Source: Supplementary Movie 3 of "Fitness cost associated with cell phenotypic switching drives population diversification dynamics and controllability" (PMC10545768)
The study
The authors follow how genetically identical bacteria and yeast switch between phenotypes over time, using GFP reporters, continuous cultures with automated flow cytometry, and microfluidics. In one culture device, the Segregostat, nutrient pulses are triggered by the measured GFP state of the population.

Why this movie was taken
It follows single cells in conditions imitating the Segregostat. Saccharomyces cerevisiae (CEN.PK 113-7D background) with a chromosomally integrated Pglc3::GFP reporter grow in a microfluidic chamber (80 x 80 µm, 850 nm high) at 30 °C. The medium alternates between 1 mM glucose for 3 h and 0.1 mM for 0.8 h. Green is GFP made from the glc3 promoter (a glycogen accumulation gene, used as a stress response reporter); grey appears to be phase contrast (100x oil objective). Single panel. In the methods GFP was imaged hourly, but the interval between movie frames is not stated. No clock, scale bar or medium label is visible in the first and last frames.

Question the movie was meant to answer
How do reporter fluorescence and growth behave over time, and from cell to cell, when glucose is switched periodically?

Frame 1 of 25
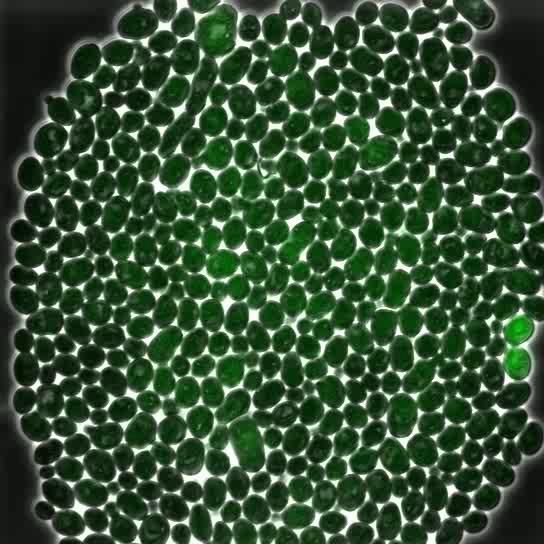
These budding yeast are one clonal population, grown as a packed single layer in a shallow chamber, that must choose between dividing and preparing for hunger. From other work, ample glucose keeps protein kinase A active, which favours growth and holds the stress activators Msn2/4 out of the nucleus. When glucose falls, that brake lifts and genes such as GLC3, which encodes the glycogen branching enzyme, are induced to build carbohydrate reserves; cells lacking Msn2/4 express much less GLC3 (PMC3166949). Pglc3::GFP reports this switch with a lag, because GFP must mature and, being probably stable, fades mainly through dilution as cells grow. Alternating 1 and 0.1 mM glucose tests whether cells switch together and whether switching costs growth.

Most cells now hold little reporter, and small buds among larger cells suggest a population that has been proliferating. Expression is already uneven: two touching cells at the colony margin, possibly mother and daughter, are far brighter than their dim neighbours, so local glucose alone cannot easily explain their state. Several enlarged cells are moderately bright, and interior cells carry about twice the GFP signal of those at the rim. Interior cells may see less glucose because outer cells consume it, though scattered fluorescence from dense neighbours could add to this. The frame does not reveal the current glucose phase.

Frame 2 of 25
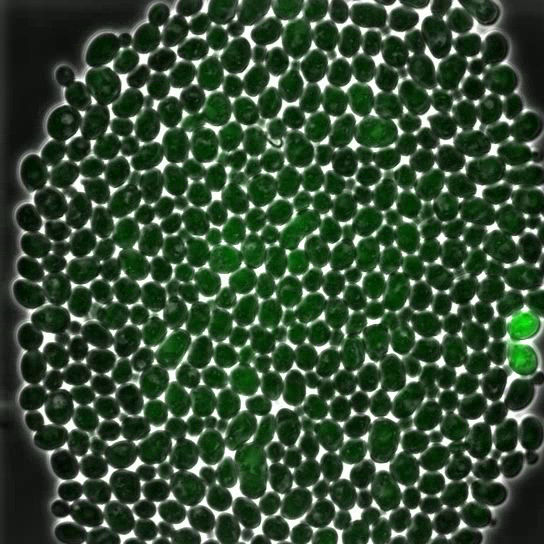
The population is mainly proliferating, and there is no collective induction of GLC3. At the upper rim, the tiny bud carried by one cell in the previous frame has swollen several-fold, and a small bud is visible beside a dim cell next to the bright pair. Growth in the packed interior pushes cells apart toward the two ends of the colony, carrying the large, moderately bright cells with it.

Several interior cells have dimmed slightly, as expected if synthesis from Pglc3 is low and growth dilutes existing GFP. The change is small, so it needs confirmation. Probably enough glucose is reaching these cells to keep the stress programme mostly off, though the reporter's lag means a recent downshift could still be hidden.

The bright pair keeps its GFP and shows neither clear enlargement nor a bud of its own. This fits a high-expression, slow-growing state: retained GFP could reflect continued synthesis, or simply too little growth to dilute it.

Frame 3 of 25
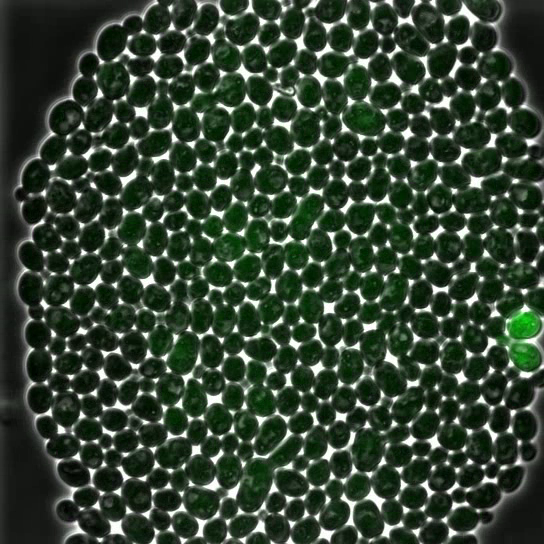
The population continues to proliferate with GLC3 largely off, and GFP made earlier keeps falling. Interior cells dim again, by about a third, including several moderately bright ones, and the rim dims in proportion. Because no new cells brighten, Pglc3 output is probably low, as expected with adequate glucose. The bud beside a large cell at the upper rim has clearly enlarged, and interior cells are still being pushed toward the two ends of the colony, so growth is real. Yet the layer stretches only by roughly a tenth, so dilution cannot explain the whole fall; GFP turnover, bleaching or a focus change, since cell interiors also look more textured, probably adds to it.

The loss is uneven. The largest interior cell and an elongated one keep more GFP than their neighbours while barely changing size, so they are probably growing slowly.

The bright pair remains without an evident bud, though a faint GFP-bearing patch now shows in the notch between its two cells. Its lower cell dims as much as the population while its upper cell loses about half that fraction, so even these touching, possibly related cells need not share one fixed expression level.

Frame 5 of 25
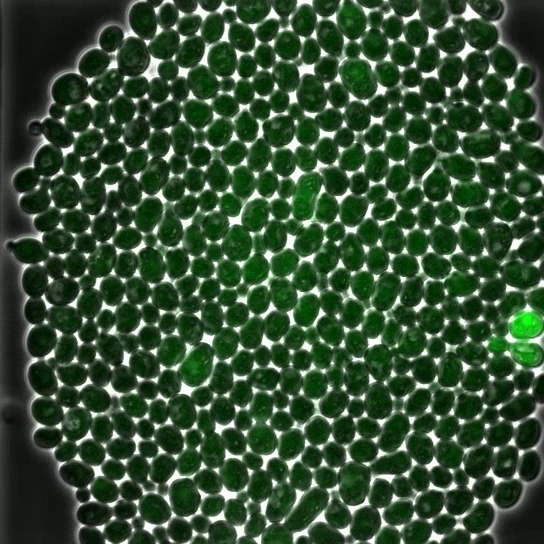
The population has switched on Pglc3 modestly and broadly, ending the decline seen earlier. Most cells, across many sizes, gain GFP together, the interior by about 80%, and then partly lose it, though they remain brighter than before. A brief burst of synthesis followed by dilution would produce this, probably after a short glucose downshift that released Msn2/4, but no medium label confirms it. The rim starts dimmer yet rises by the same proportion, so outer and inner cells probably sense the same drop; the standing interior excess may reflect local depletion or out-of-focus light from dense neighbours.

Growth slows as the response begins. The elongated cell and the largest interior cell move only about 4% farther apart while GFP rises, then about 20% in the next step. Falling glucose would cut biosynthesis and release Msn2/4 together. A bud at the left rim swells even through the slow phase, and a neighbouring rim cell puts out a new one, so this is a slowdown rather than an arrest. The two landmark cells also stand out above their neighbours, suggesting stronger synthesis or slower dilution.

A small GFP-bearing cell is now distinct beside the bright pair. If it is their bud, which its attachment does not yet prove, the earlier view of the pair as non-budding needs correcting: high expressers can still divide and pass GFP on.

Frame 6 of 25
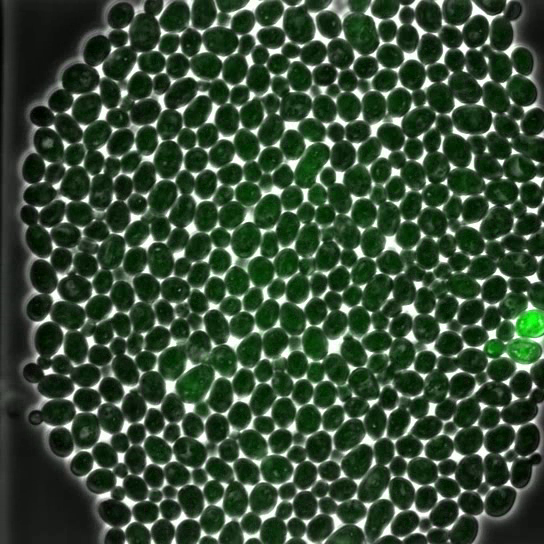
The mild GLC3 response is ending: most interior cells lose GFP together while growth continues. Expansion carries the elongated cell and a large, moderately bright cell toward one end of the colony and the largest interior cell toward the other. Small buds now project from cells at both side rims. Synthesis has therefore probably fallen below dilution, as expected if restored glucose reactivates protein kinase A and excludes Msn2/4 from the nucleus, although the medium remains unmarked.

Dilution may not explain everything. The elongated cell dims without clearly enlarging, so GFP turnover, bleaching or a slight focus change may contribute. The bright pair does not fade similarly: both of its cells hold their GFP while the population loses about a fifth, which argues against a uniform loss of signal. These cells probably sustain expression when most others do not.

The small GFP-bearing cell is now rounder. It keeps its GFP and the same spacing from the lower cell even though its bearing has shifted slightly, so it is more likely a bud or daughter still joined to that cell than one set free. Its parentage remains unproven.

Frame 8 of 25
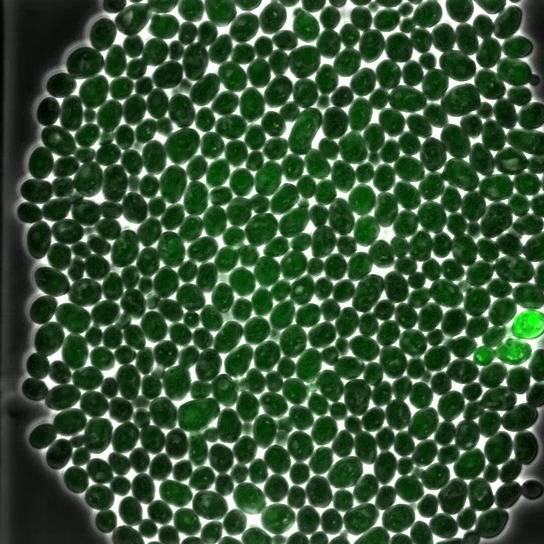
The population induces Pglc3 again, completing a second turn of the cycle. GFP first falls further in most interior cells, then rises by about 70% in cells of many sizes. This shared rise four frames after the previous peak fits the 3.8 h medium cycle if frames are about an hour apart, so a fresh glucose downshift probably released Msn2/4 again. The medium is unmarked. The bright pair, which hardly grows, dips and recovers with the population, so slight focus changes could add to the swing.

The rim again rises by much the same proportion as the interior from its lower baseline, so outermost cells look dim without being unresponsive. Growth continues more slowly: the elongated cell and the largest interior cell move about 13% farther apart per frame, against 20–30% in the two steps before. Buds at both side rims have still swollen to small-cell size.

Response strength is not fixed. The elongated cell no longer stands out, while some round neighbours now exceed it, weakening the idea that it is a persistent high expresser. The bright pair stays far above the rest, and its lower cell and the small companion brighten with the population, suggesting that they still respond to the pulse.

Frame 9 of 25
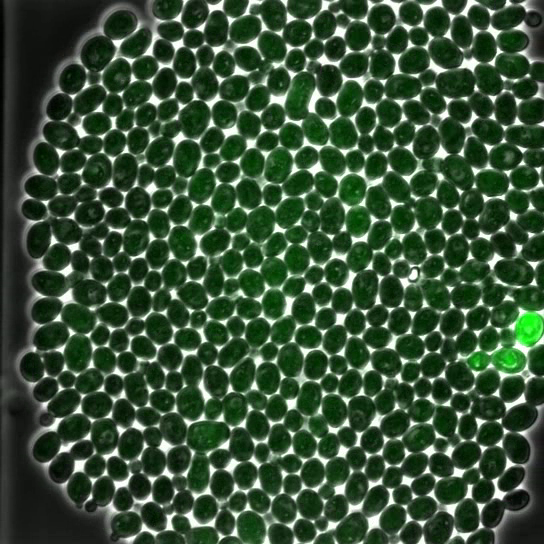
The second GLC3 pulse is already ending in most cells, as the first did. GFP falls modestly across the interior while growth continues: small new buds appear on several cells at the lower-left rim, and expansion carries the elongated cell and the largest interior cell about a fifth farther apart. Returning glucose has probably lowered Pglc3 output below the rate of dilution. Such a brief, shallow response suggests that cells leave the stress programme before making much reporter, and growth picks up again at once.

Exit from the response is uneven. Two neighbouring round interior cells still exceed those around them, and the elongated cell stands out again, so its loss of rank last time was not lasting. Slower growth or prolonged synthesis could explain either case.

The bright group diverges from the population: its lower cell brightens, and the small companion holds or gains slightly, as most cells dim, so sustained synthesis is more likely than retained GFP alone. The brightest cell now reaches the top of the display range, so any further gain in it would be hidden. The companion keeps its place against the lower cell; its far end tapers, but that alone does not show a bud.

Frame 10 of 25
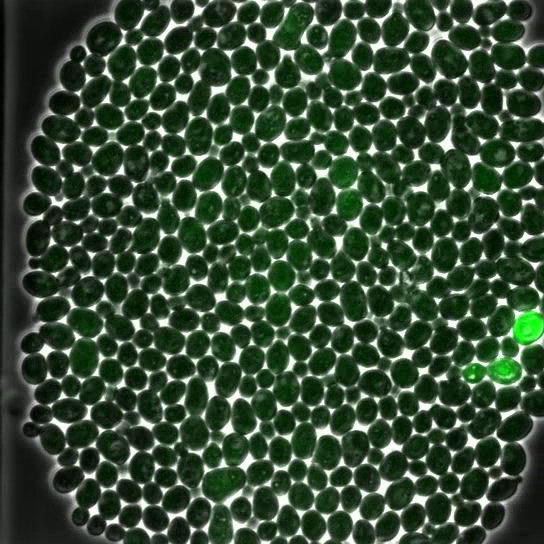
The population is back in growth with GLC3 mostly off, and dilution now looks sufficient to explain the fading reporter. The elongated cell and the largest interior cell moved about 30% farther apart in this single interval as proliferating cells between them expanded the layer. With the side margins nearly fixed, growth of that size would by itself remove roughly a quarter of a stable GFP's concentration, close to the modest dimming across the interior. This makes rapid GFP degradation or heavy bleaching less necessary. Several tiny buds along the lower-left rim have also swollen to small-cell size, so the pulse left no visible arrest.

The two round interior neighbours stay brighter than those around them without clearly enlarging or budding, so slow growth probably helps them retain GFP.

The bright pair has separated, with dim cells now between its members, yet both stay bright. Their contact is therefore not needed for high expression. The small companion keeps its GFP and remains beside the lower cell.

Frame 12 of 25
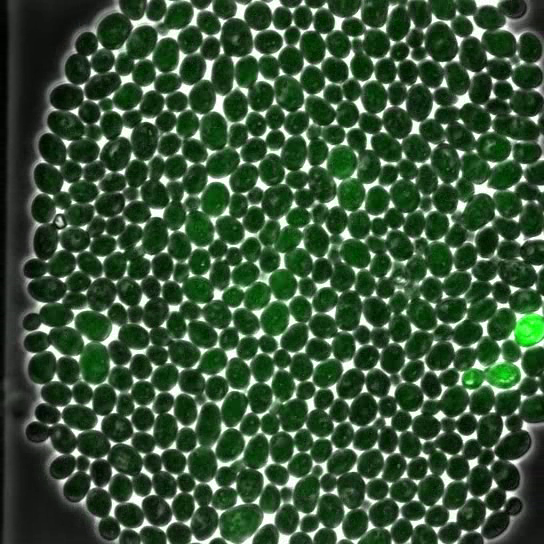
The population starts a third Pglc3 pulse, and growth slows as it begins. Over the first half of the interval, interior cells move only about 3% apart, a tiny bud at the lower-right rim stays tiny, and GFP stops falling without clearly rising. Expansion then resumes, carrying the largest interior cell several times farther than in the preceding step; the bud swells and GFP rises by about a fifth in cells of many sizes. A short glucose drop probably slows growth at once and releases Msn2/4, while the reporter lags through synthesis and maturation. In the first pulse the slowdown and the rise fell within one frame, so the apparent order probably depends on where the frames fall in the cycle. The four-frame spacing again fits 3.8 h. The slowdown therefore recurs, and it is brief rather than a lasting arrest.

Response strength still varies. Two cells near the left rim brighten well above their dim neighbours, so position alone does not set expression. The separated bright cells and small companion keep their GFP, consistent with a high state persisting across cycles.

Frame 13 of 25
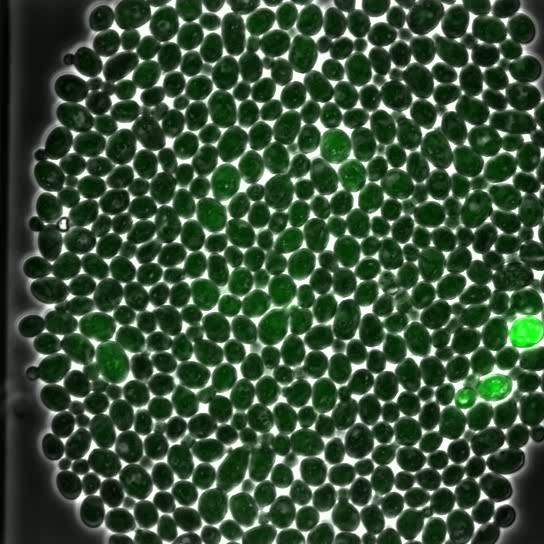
The population is leaving its third GLC3 pulse and putting resources back into division. Interior cells lose GFP together, while expansion moves recognisable interior neighbours roughly 10–20% farther apart along the colony's long axis. Growth on that scale could dilute much of the reporter, so Pglc3 output has probably fallen as glucose and protein kinase A activity returned, though the medium is still unmarked.

Several left-rim cells now carry tiny buds that were not evident before. Their near-simultaneous appearance after the apparent growth pause could mean that refeeding released cells waiting in G1, where yeast judge nutrients before budding; a few rim buds cannot establish synchrony.

Individual exits differ. The two cells that brightened near the left rim both hold their GFP as the population fades, suggesting longer synthesis or slower dilution. The separated bright cells and the companion keep their GFP with little change in size, consistent with a slow-growing, high-expression state.

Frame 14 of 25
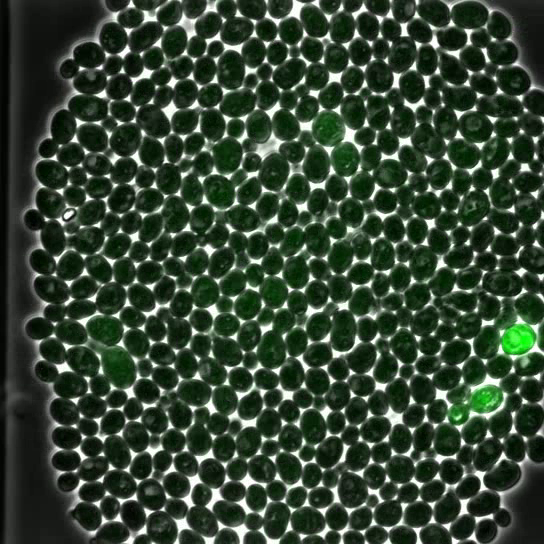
The population is in the growth phase of its third cycle, with GLC3 output low and pulse-made GFP falling. Buds along the left rim swell to small-cell size, and recognisable interior neighbours move about 10% or more farther apart along the long axis while most cells dim together. Glucose has probably stayed high enough since refeeding to keep protein kinase A active and Msn2/4 largely out of the nucleus. GFP drops by nearly a third in this one step, more than that growth would dilute, so turnover, bleaching or focus probably adds to the loss.

The brighter responders leave later but still leave. Both cells near the left rim now fade, as do the two round interior neighbours, without obvious enlargement. Their brightness was therefore delayed exit rather than a locked state like that of the two brightest cells. A dim, narrow projection now shows where the left-rim pair touch, possibly a bud from one of them.

The two brightest cells and the companion remain far above the rest. The former partner and the companion dim at nearly constant size, again more than dilution allows. A dim small cell is now clearer between companion and lower cell; its low GFP argues against an attached bud, which would share their cytoplasm.

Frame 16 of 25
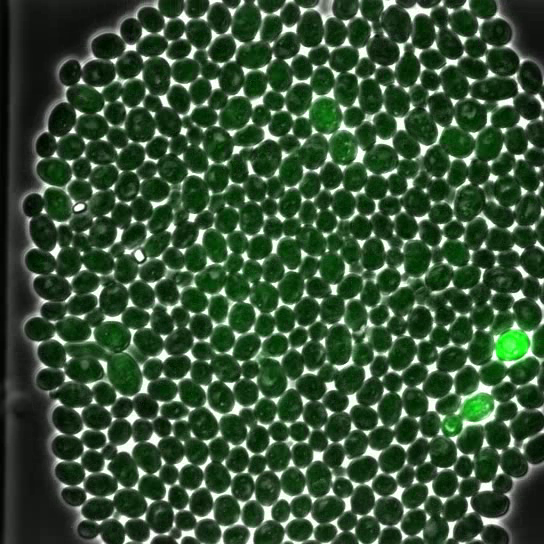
The population enters a fourth Pglc3 pulse, and growth again stalls as it begins. Cells first keep almost the same positions, stretching apart by only about 2%, while GFP rises by half or more across interior and rim; expansion then resumes, pushing the bright cells along, while GFP stays raised. A glucose drop probably cuts biosynthesis and releases Msn2/4 together. With little growth to dilute it, even modest new GFP accumulates, and the later plateau suggests late synthesis or maturation offsetting dilution. The slowdown and the rise coincide here but not in the third pulse; a 3.8 h cycle sampled hourly would catch successive pulses at slightly different stages, which fits.

Two adjacent left-rim cells brighten while nearby rim cells stay dimmer, so a peripheral position does not prevent induction. The dim projection at their junction lengthens into a markedly elongated cell lying toward the margin. It is probably an elongated bud of one of the pair, so responders of this kind can still bud.

The brightest cell stays far above the rest. Its former partner and the companion both brighten again with the population, suggesting that these high expressers still respond to shared pulses.

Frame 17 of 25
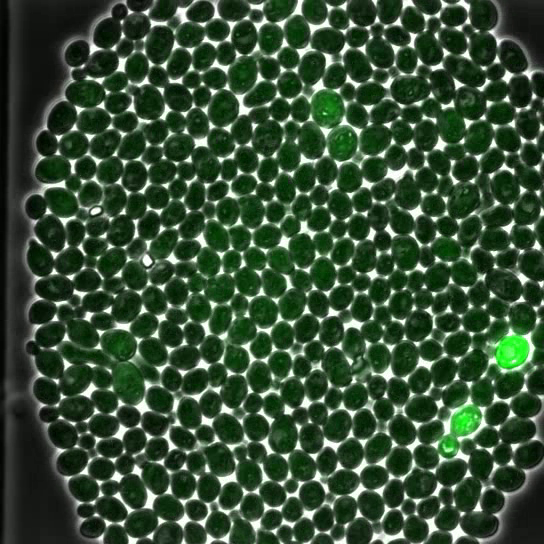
The population is leaving its fourth GLC3 pulse and returning to growth. GFP falls modestly in many interior and rim cells as the packed layer spreads again, so Pglc3 output has probably dropped below dilution. Restored glucose, with protein kinase A excluding Msn2/4, would explain both changes, though the medium remains unmarked.

Tiny buds now appear in several interior gaps and at the left rim. A similar appearance of buds followed the third pulse, which strengthens the idea that refeeding releases some cells held before budding. Ongoing asynchronous division could also supply these buds, so population-wide synchrony is not established.

The two round interior neighbours hold or slightly gain GFP while the population fades, and so does the upper of the two left-rim responders; only its lower neighbour dims. These cells probably respond strongly or dilute GFP slowly, as after the last pulse, without being locked on. A second narrow, dim cell has appeared at the junction of the left-rim pair, probably another elongated bud.

The former partner and the companion brighten by about 15% as most cells fade, so they are still making reporter. The companion swings round with the partner at unchanged spacing while other cells flow past, which suggests that the two are still joined. The brightest cell stays high as growing dim cells push it and its former partner farther apart.

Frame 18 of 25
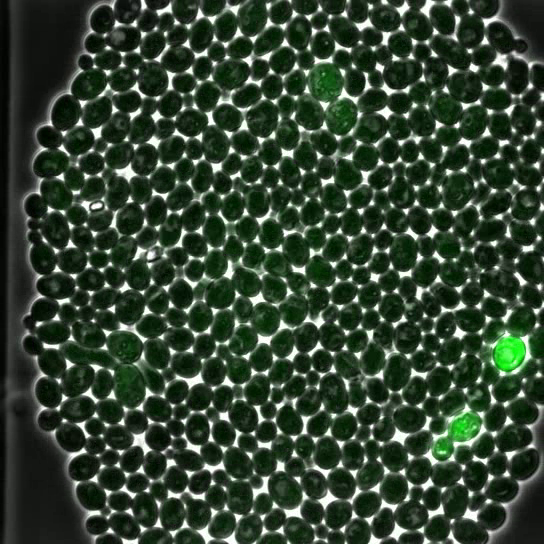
The population is in the growth phase of its fourth cycle, with Pglc3 output low and reporter from the last pulse fading. Interior cells on either side of the layer's middle move about 15% farther apart as dividing cells spread it along its long axis. With the side margins nearly fixed, this growth alone would remove only about an eighth of a stable GFP, yet most cells lose about a third. A left-rim bud has swollen and new small ones project at both side margins, so the stall caused no lasting arrest. Glucose has probably stayed sufficient since refeeding.

The round neighbours and the two large cells near the left rim also fade, without clear enlargement, and even the slow-growing former partner and companion lose about a sixth. Dilution therefore explains the loss poorly; GFP turnover or bleaching may contribute, as may a focus change that makes cell interiors look more textured. The round pair is again leaving late rather than staying locked on.

The brightest cell still fills the display range, so a small fall in it would not show; a large, round, phase-light body, probably its vacuole, now occupies much of its interior. Its former partner and the companion remain far above their neighbours, so the high state outlasts this recovery too.

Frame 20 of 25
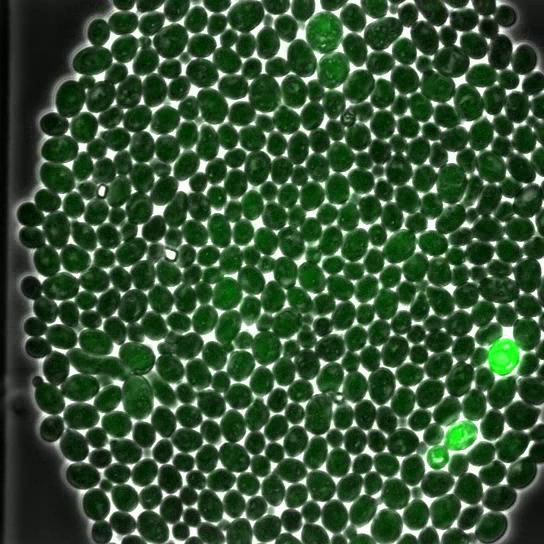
The population starts a fifth Pglc3 pulse, again pairing induction with a pause in growth. GFP nearly doubles in interior and rim cells alike while the upper round neighbour moves only about 5% farther from the large left-rim cells along the long axis. That distance then grows about 17% as expansion resumes, and GFP stays raised instead of fading at once. A glucose drop probably slowed biosynthesis and released Msn2/4, with late synthesis or maturation offsetting dilution after refeeding. Cell interiors also look smoother, so a focus change may exaggerate the rise.

Rises near frames 4, 8, 12, 15 and 19 average 3.75 frames apart, matching the 3.8 h cycle if frames are hourly. Tiny left-rim buds stay small during the pause, then reach small-cell size, so arrest is brief.

The round neighbours rebrighten and again end above the cells around them, although in proportion they gain no more than the population. Their bias is therefore a reproducibly higher level rather than a larger fold response. The former partner and the companion also brighten by about a quarter, while the brightest cell stays at the display limit, consistent with responses to pulses on top of a lasting high state.

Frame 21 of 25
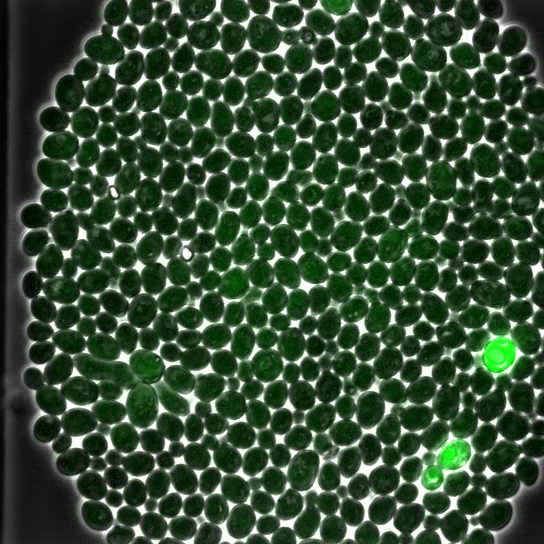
The population is leaving its fifth GLC3 pulse and growing again, with glucose probably restored and Msn2/4 excluded from the nucleus. The lower of the two round neighbours and the large left-rim cells move about 25% farther apart along the long axis. With the side margins nearly fixed, that expansion could dilute a stable GFP by about a fifth, much of the modest fading seen across interior and rim cells.

Exit is again uneven: one round interior cell and the large left-rim pair stay above their neighbours at similar size, suggesting slow dilution or longer synthesis. The two narrow cells at the pair's junction still point to it, as buds of these cells would. Growth has pushed the upper round neighbour out of view, so its repeated strong response can no longer be followed.

Dim cells growing between the brightest cell and its former partner widen their gap by about a quarter. The former partner and the companion keep their GFP unchanged as the population fades, and the brightest cell stays at the display limit. If this state costs growth, as it appears to, fast-growing neighbours will gradually displace these cells.

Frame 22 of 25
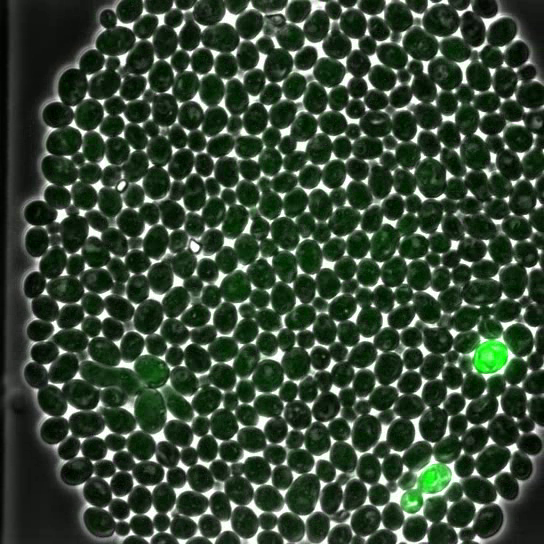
The population is finishing its fifth recovery, with GLC3 output low and GFP down by nearly a third across most interior cells. The brightest cell and its former partner separate by about another fifth, but the layer as a whole stretches by only 5–10% along its long axis, and both side margins draw in slightly. Net growth was therefore probably small, and dilution alone does not account for the fading; GFP turnover, bleaching or focus may add to it. One possibility is that glucose is about to fall, or has just fallen, since the earlier rises predict the next near frame 23. Looser packing as cells leave the view could also slow the spread.

Both round neighbours have now been carried out of view. In the left-rim pair the lower cell fades slightly while the upper one holds its GFP at nearly constant size, so these touching cells leave the response at different rates.

The brightest cell shows no fall within the display's limit, and its former partner and the companion remain far above their neighbours. Their high state has therefore persisted into a fifth trough.

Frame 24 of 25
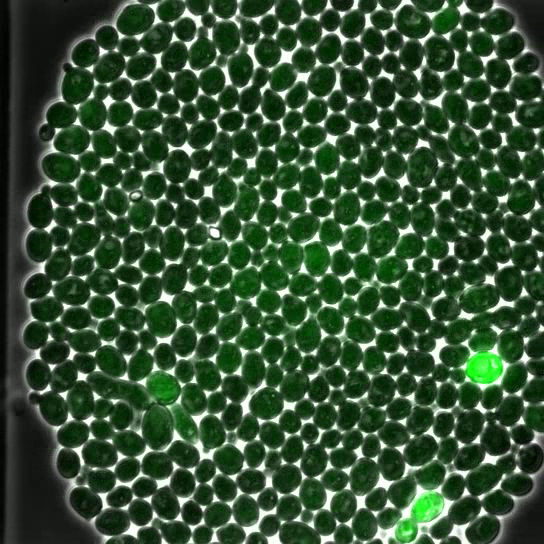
The population fires its sixth Pglc3 pulse, and growth again stalls as it starts. GFP rises by about 80% across the interior, and as much at the rim, while the brightest cell and its former partner separate by only about 3%; expansion then resumes, adding about 10%, with GFP easing in places but staying above its starting level. The rise comes at frame 23, as predicted, bringing the average spacing to 3.8 frames, which strongly suggests cells follow the medium cycle if frames are hourly. Falling glucose probably slowed growth and released Msn2/4, and refeeding then restored growth. Small buds newly evident at the left rim fit this.

Response strength is individual. A previously dim cell near the far end of the layer now outshines its neighbours. In the large left-rim pair the upper cell nearly doubles its GFP and keeps it, reaching a level it did not reach in earlier pulses, while the one touching it rises only by about a quarter. Shared timing therefore does not impose a shared dose.

The former partner and the companion stay high, and the brightest cell remains at the display limit.

